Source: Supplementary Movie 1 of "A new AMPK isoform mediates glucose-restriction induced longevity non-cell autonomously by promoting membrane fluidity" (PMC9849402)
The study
The authors feed C. elegans either control E. coli ("ad libitum", AL) or E. coli mutants low in glucose ("glucose-restricted", GR), and test how the diet affects lifespan, fat and cell membranes.

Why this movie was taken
It is one of a pair (Movies 1 and 2) of photobleaching (FRAP) recordings comparing AL and GR diets in control worms, strain QC114. Which diet is shown is not labelled; by order it is probably AL. Green is membrane-associated GFP (Pglo-1::GFP-CAAX) in intestinal cells of an L2-L3 larva. A circular membrane region (0.75 µm radius) is bleached with a 488 nm laser for 5 s, then imaged by confocal microscopy; the small circle near the blue "1" is probably that region. Single panel. The methods give one image every 2.0 s for 90 s; no clock or scale bar is printed, and whether the first frame precedes the bleach is not stated.

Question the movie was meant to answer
How does GFP fluorescence in the bleached patch of intestinal membrane change over time, and how fast?

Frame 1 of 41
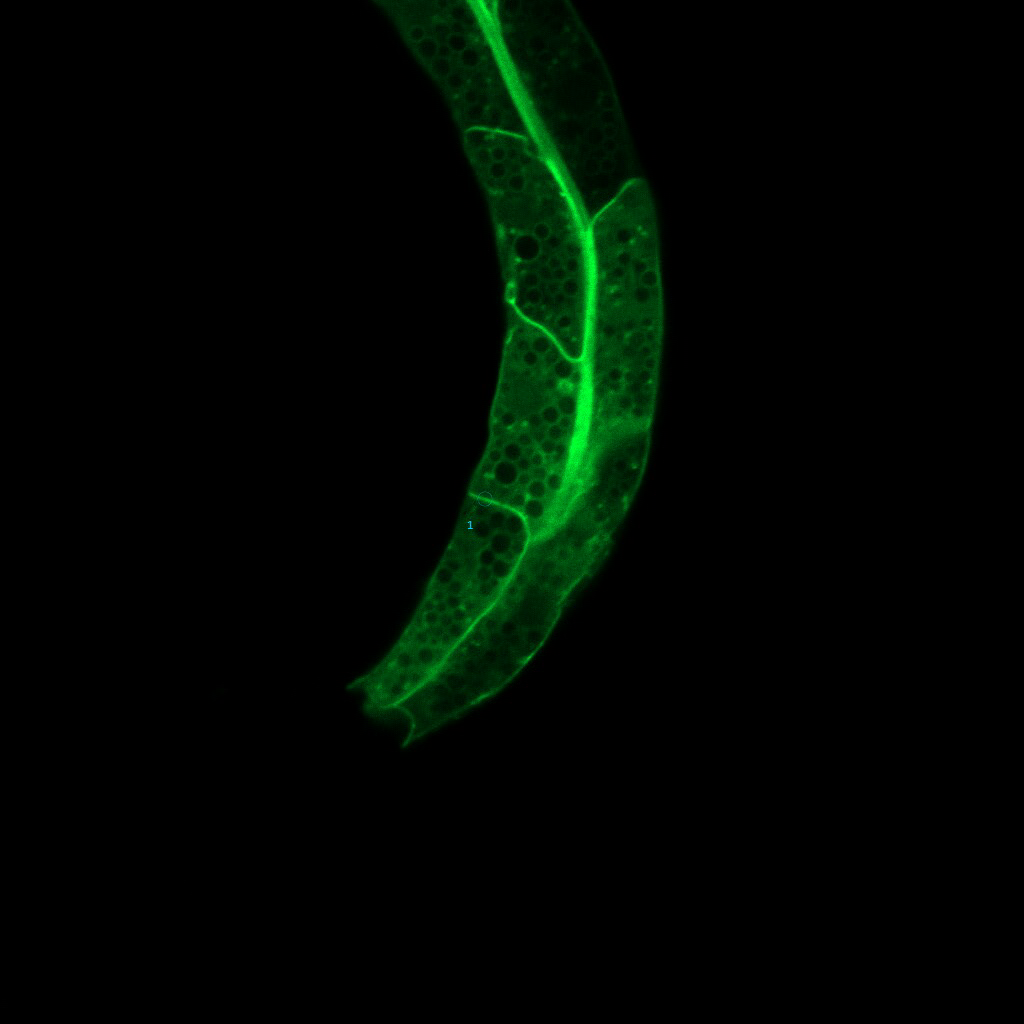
The tissue is the larval gut, a tube of large epithelial cells, mostly arranged as pairs around a shared lumen. These cells digest bacteria, absorb nutrients and store fat. The glo-1 promoter drives GFP-CAAX in them; its lipid-modified tail anchors it to the inner face of the plasma membrane. GFP-CAAX is strongest along the central apical surface, where microvilli probably pack much membrane into little space, and thinner along the lateral borders between neighbours and the outer basal edge. A weaker cytoplasmic signal outlines round, GFP-excluding compartments, probably lipid droplets and gut granules.

The circled target lies on a lateral border near its basal end. That line should contain two apposed plasma membranes, one from each neighbour, too close to resolve, so bleaching would hit both. Bleached GFP does not regain fluorescence within seconds; recovery would require intact GFP-CAAX to arrive, mainly by diffusion along the membrane, perhaps with some exchange from cytoplasm or vesicles. Its speed therefore reports membrane fluidity, which depends partly on fatty acids and so may respond to diet.

At present the border runs through the circle without an obvious gap, so this frame most likely precedes the bleach and gives the baseline.

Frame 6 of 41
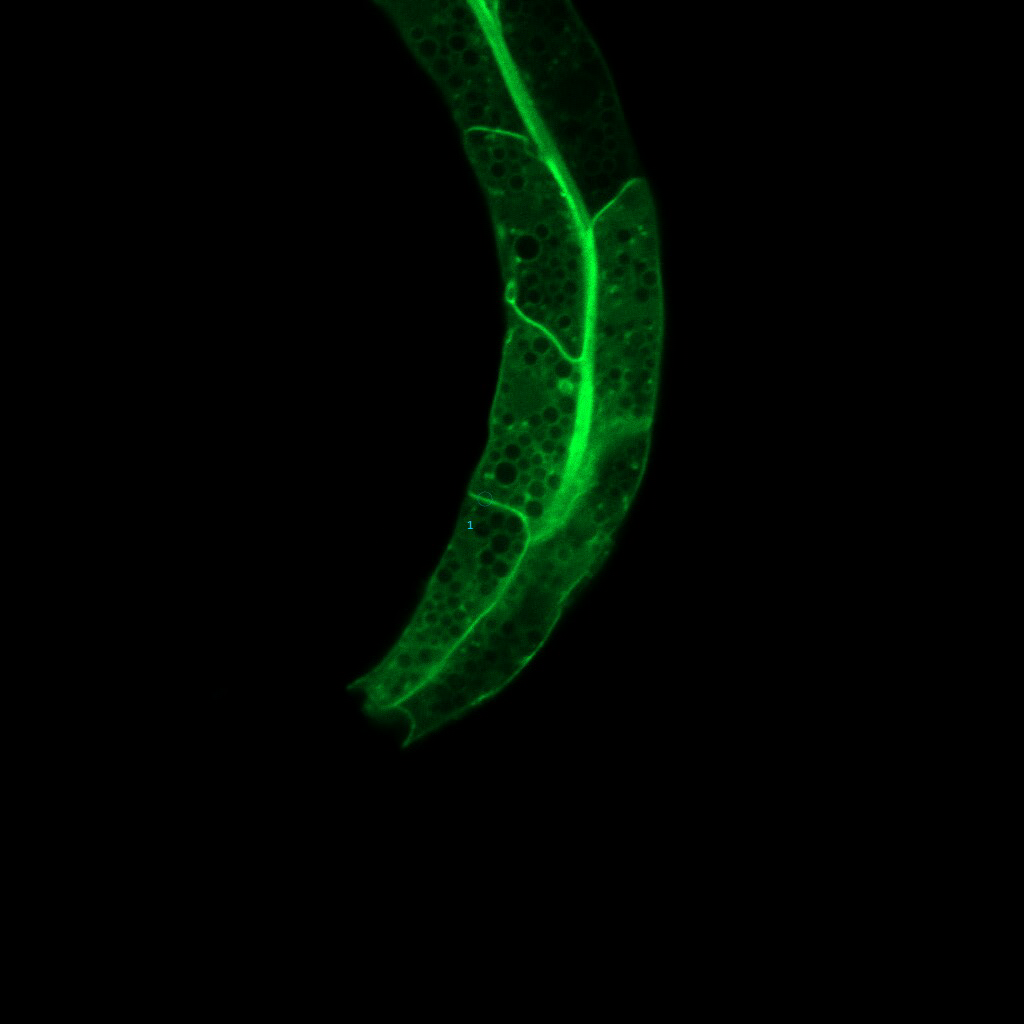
The gut cells hold a steady distribution of GFP-CAAX over this interval, about 10 s if images are 2 s apart. The targeted lateral border stays continuous through the circle, with no gap forming or filling in, which strengthens the reading that these are baseline images before the bleach. A patch already bleached would be expected to brighten, unless it had fully recovered before the recording began.

A constant signal does not mean the proteins are still. GFP-CAAX is probably diffusing along the inner face of each membrane all the time, but as many molecules enter the patch as leave it, so the movement is invisible until bleaching marks one population.

The borders and apical surface keep their places, and most round compartments shift little, so the tissue is still enough for a later loss of signal at the target to be told apart from the membrane moving away. The scanning itself causes no obvious fading.

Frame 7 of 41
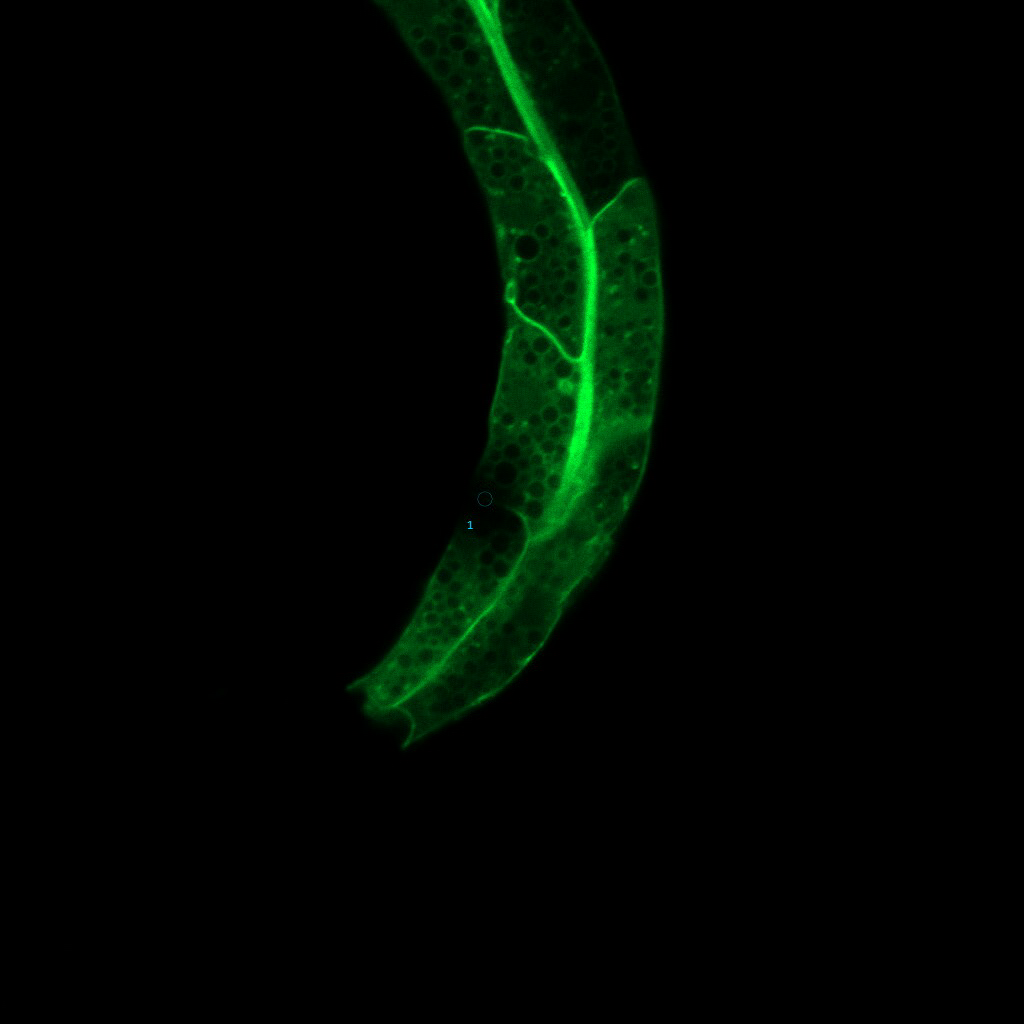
The laser has now bleached GFP-CAAX at the target, which confirms that the earlier frames were the baseline. The lateral border is almost black from its basal end through the circle, and its apical part keeps only about a third of its signal. Droplet-like compartments nearby stay put, so fluorophore has been lost without visible movement or rupture of the membrane.

The loss fades outward through both neighbours' cytoplasm and basal membranes, and signal reaches half of baseline only about 5 µm from the centre, some six circle radii. Light spreading beyond the circle probably explains part of this. The rest could be mobile GFP-CAAX passing through the beam during the 5 s pulse, or bleached molecules already diffusing outward.

Even the nearest apical surface and the facing cell across the lumen are dimmer by about 5%, so bleaching light probably also reached membrane above and below the focal plane; more distant cells are unchanged. Intact GFP-CAAX must come from the dimmed apical part of the border, from more distant membrane, including the same sheet out of focus, or from cytoplasm. With such a wide depleted zone, refilling may be slower than the small circle suggests.

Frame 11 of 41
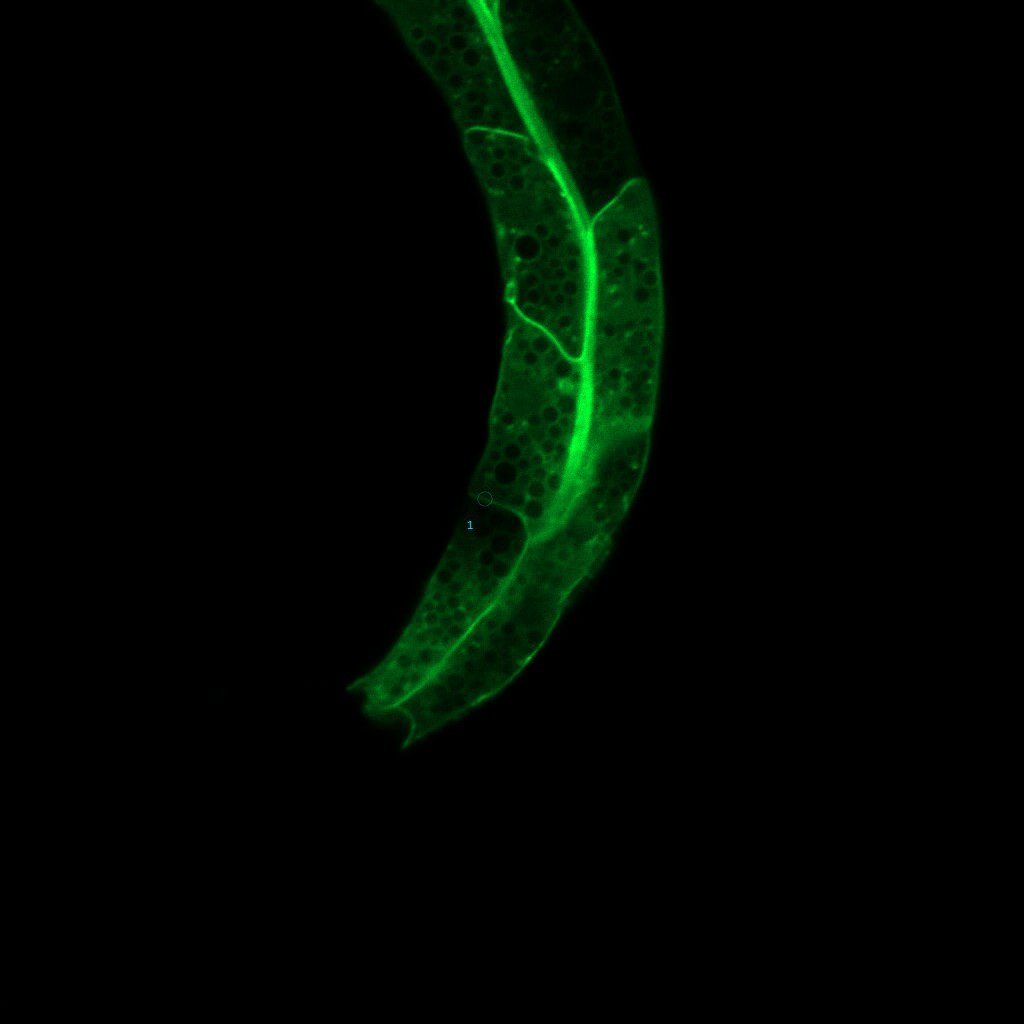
Intact GFP-CAAX is now refilling the bleached border, so much of the reporter there is mobile. Over four images, about 8 s if they are 2 s apart, signal in the circle rises from about 7% to a third of baseline. The line brightens at its basal corner, circle and middle together rather than as a front travelling from the apical side. It is brighter apically mainly because that part lost less. Diffusion flattening a broad, smooth-edged bleach would do this, and supply from cytoplasm or from membrane outside the focal plane could add to it.

The two neighbours refill unequally. Beside the border, the inner cell's cytoplasm goes from about a fifth to nearly half of baseline, while that of the terminal cell, the one nearer the end of the gut, goes from under a tenth to a quarter. Gap junctions are too narrow to pass GFP, so each cell must draw on its own pool.

The inner cell visibly pays for this: a smooth, droplet-free round region about 10 µm from the target, probably its nucleus, dims by about 8%, while the next cell along the gut does not. Part of its internal reporter must therefore be mobile across the cell.

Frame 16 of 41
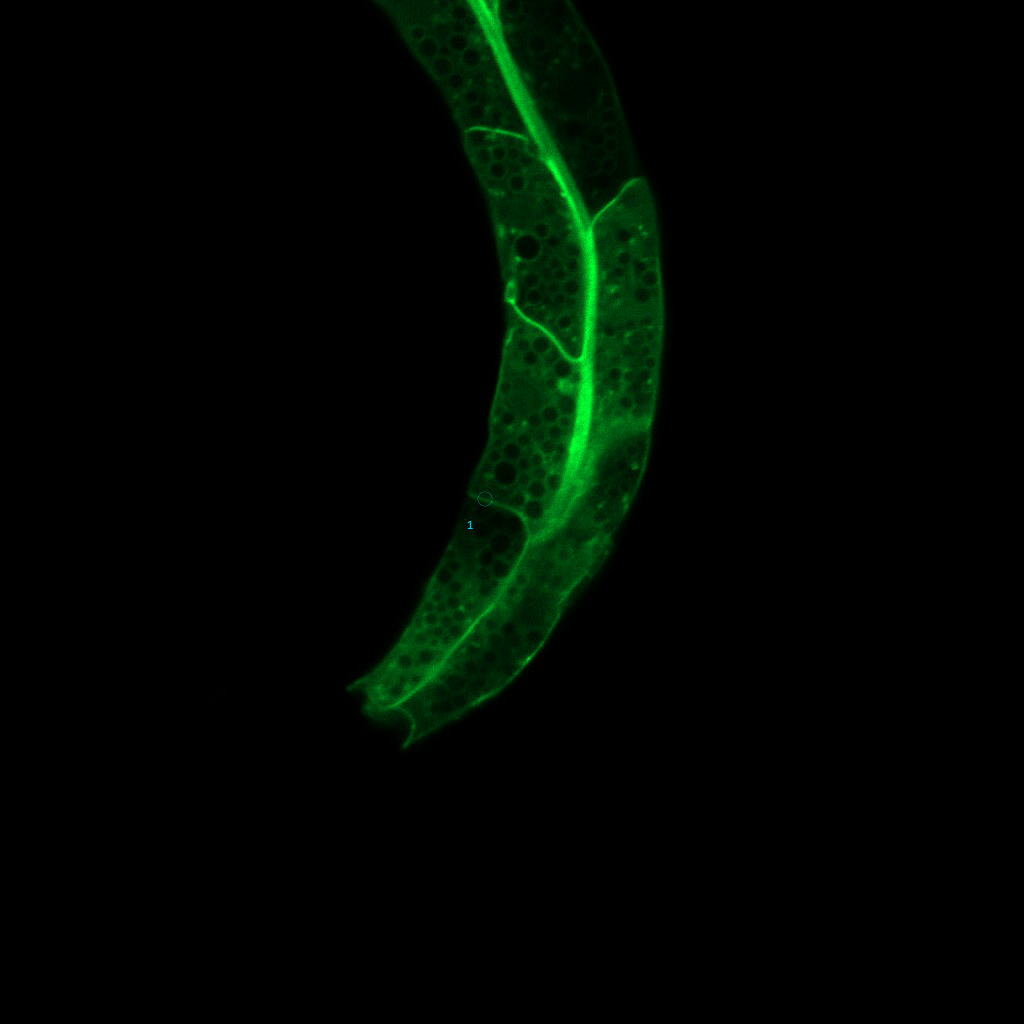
GFP-CAAX keeps refilling the bleached border, in small steps from image to image and with no sudden jump. About 18 s after the bleach was first seen, the line runs clearly through the circle to the basal corner, at nearly half of baseline. The contrast between its apical and basal parts has weakened, as expected when diffusion evens out a gradient. In the inner cell, the basal membrane is now also a distinct line down to that corner, so intact reporter could be entering the border from both ends.

The terminal cell is still darker, but its cytoplasm beside the border is gaining about as fast as the inner cell's, from about a quarter to over a third of baseline. A few micrometres deeper it has hardly changed since the bleach. Soluble GFP in open cytoplasm would probably mix over this distance within seconds, so much of the terminal cell's internal signal may be bound to internal membranes or hindered by packed droplets.

In the inner cell the distant, nucleus-like region keeps dimming, to a little over 80% of baseline, so internal reporter is still spreading toward the bleached side. A cytoplasmic contribution to its membrane therefore remains possible.

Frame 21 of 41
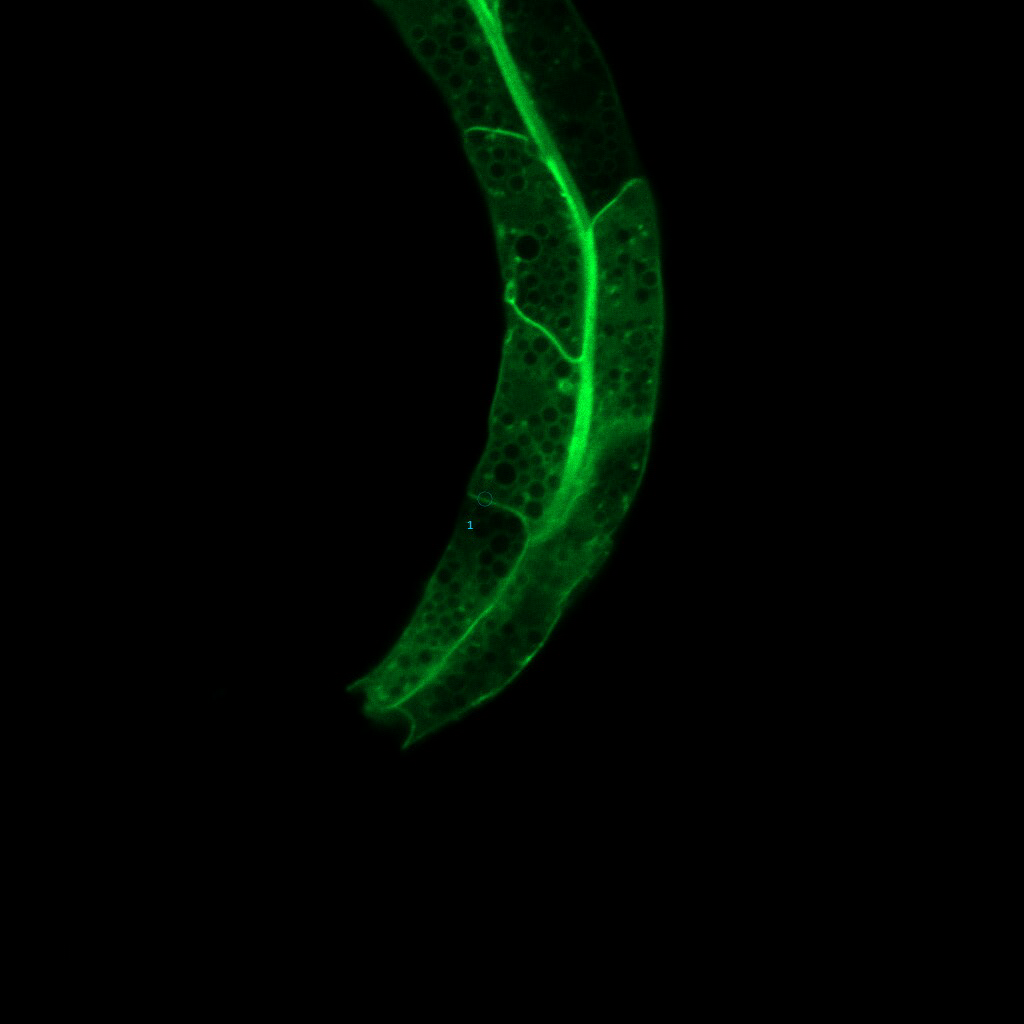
GFP-CAAX is still refilling the bleached border, but more slowly. By about 28 s after the bleach was first seen, the circle has risen to just over half of baseline, a gain less than half that of the previous 10 s. Slowing is expected of diffusion: as the border fills, the concentration difference driving net inward movement shrinks. The remaining deficit could be slow supply across the wide bleached zone or a less mobile fraction of reporter, and this interval cannot separate them.

The terminal cell's cytoplasm beside the border is darker than the inner cell's but creeps upward, to about two-fifths of baseline. It is filling more slowly than the line, so its local internal pool is unlikely to be the line's main source, though it need not be cut off from it.

In the inner cell, the dimming of the distant nucleus-like region levels off near 80% of baseline. Its internal pool has therefore largely evened out, and the whole cell now holds less intact reporter, which must limit how far its membrane can recover. The border and tissue hold their places, so the small gains at the target are real recovery rather than drift.

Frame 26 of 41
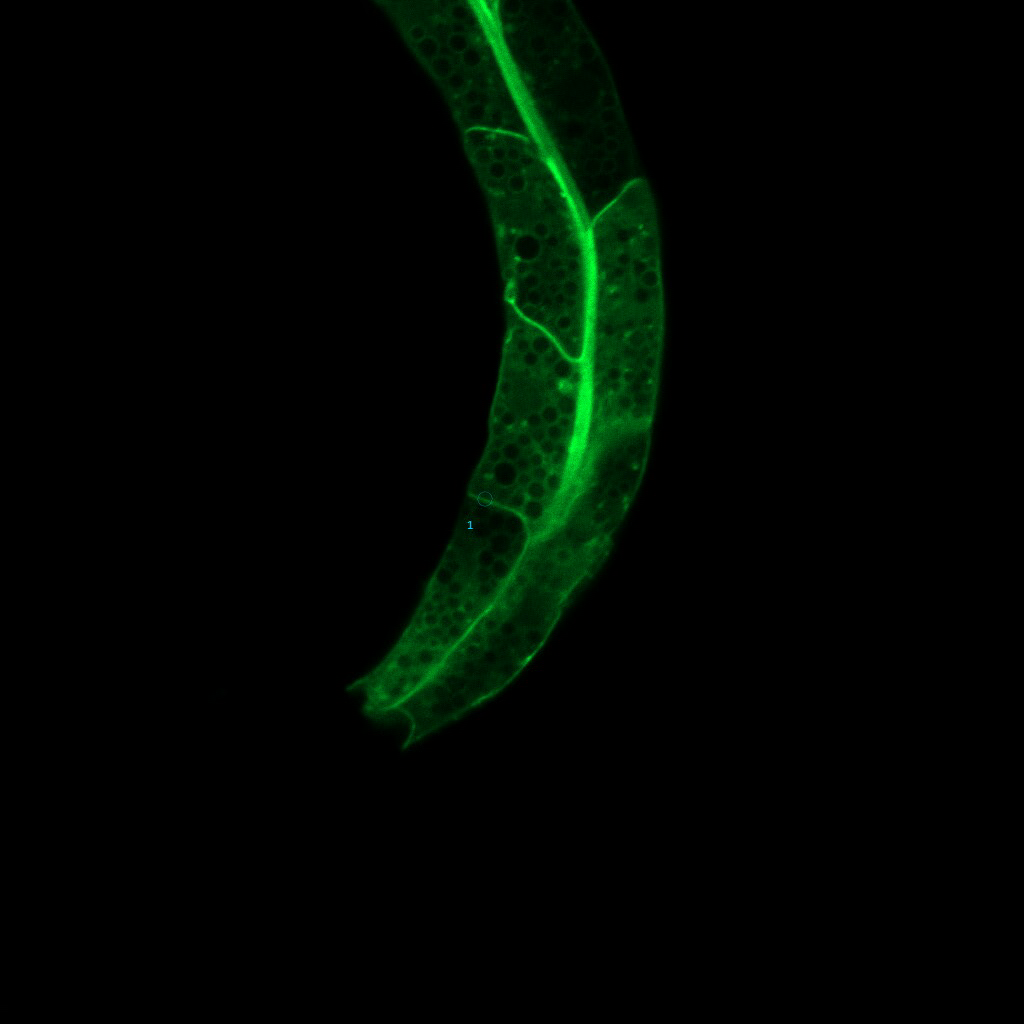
The bleached border is approaching a plateau but has not reached it. About 38 s after the bleach was first seen, the circle stands a little under 60% of baseline, up by about a twentieth of baseline in 10 s, and the line runs fairly evenly to the basal corner. GFP-CAAX is probably exchanging along the membrane in both directions, but with the local gradient nearly flat, little net signal enters.

The terminal cell's cytoplasm beside the border also keeps gaining slowly and is now roughly half refilled. This fits internal reporter that is hindered or reversibly bound, rather than wholly fixed. The inner cell's cytoplasm, at about two-thirds of baseline, has nearly levelled off, as has its distant nucleus-like region.

Some small droplets near the inner cell's apical surface change outline slightly. The border and the surrounding tissue stay in place, so this is probably local organelle movement, and the gain at the target is not simply refocusing.

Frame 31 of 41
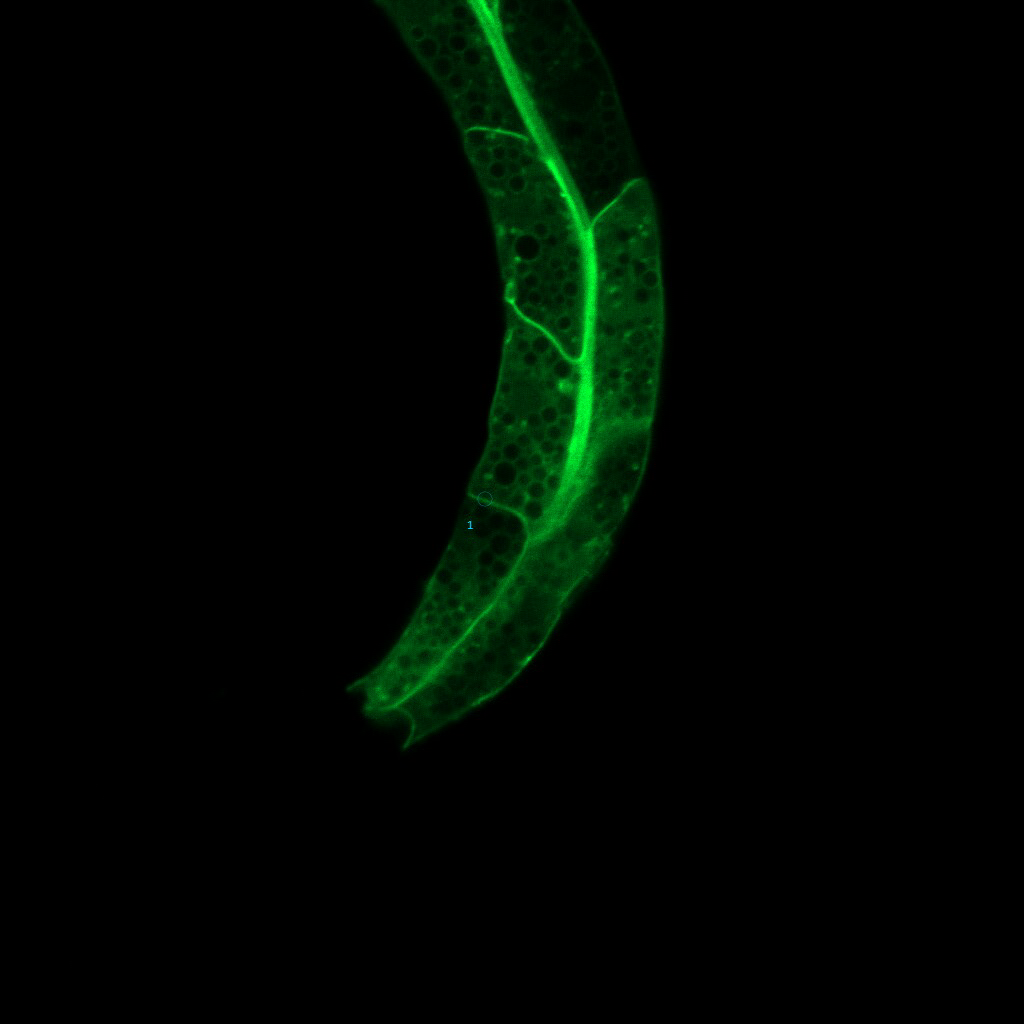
GFP-CAAX in the bleached border makes its last small gain. About 48 s after the bleach was first seen, the circle is at just over 60% of baseline, a few per cent above its level 10 s earlier. The gain is close to the flicker between images but continues the earlier trend, so it is probably the slow tail of reporter arriving from more distant membrane.

The terminal cell's cytoplasm beside the border is still the darker of the two, but it continues to brighten while the inner cell's is nearly level. Its basal edge next to the corner has come back to about half of baseline, against about four-fifths for the inner cell. Lateral and basal membrane are continuous within each cell, so the terminal cell's share of the border may also be less refilled. That is a guess: its basal edge was already fainter before the bleach, and the two membranes of the border cannot be resolved.

Droplets near the inner cell's apical surface again change outline slightly, while the target border holds its place.

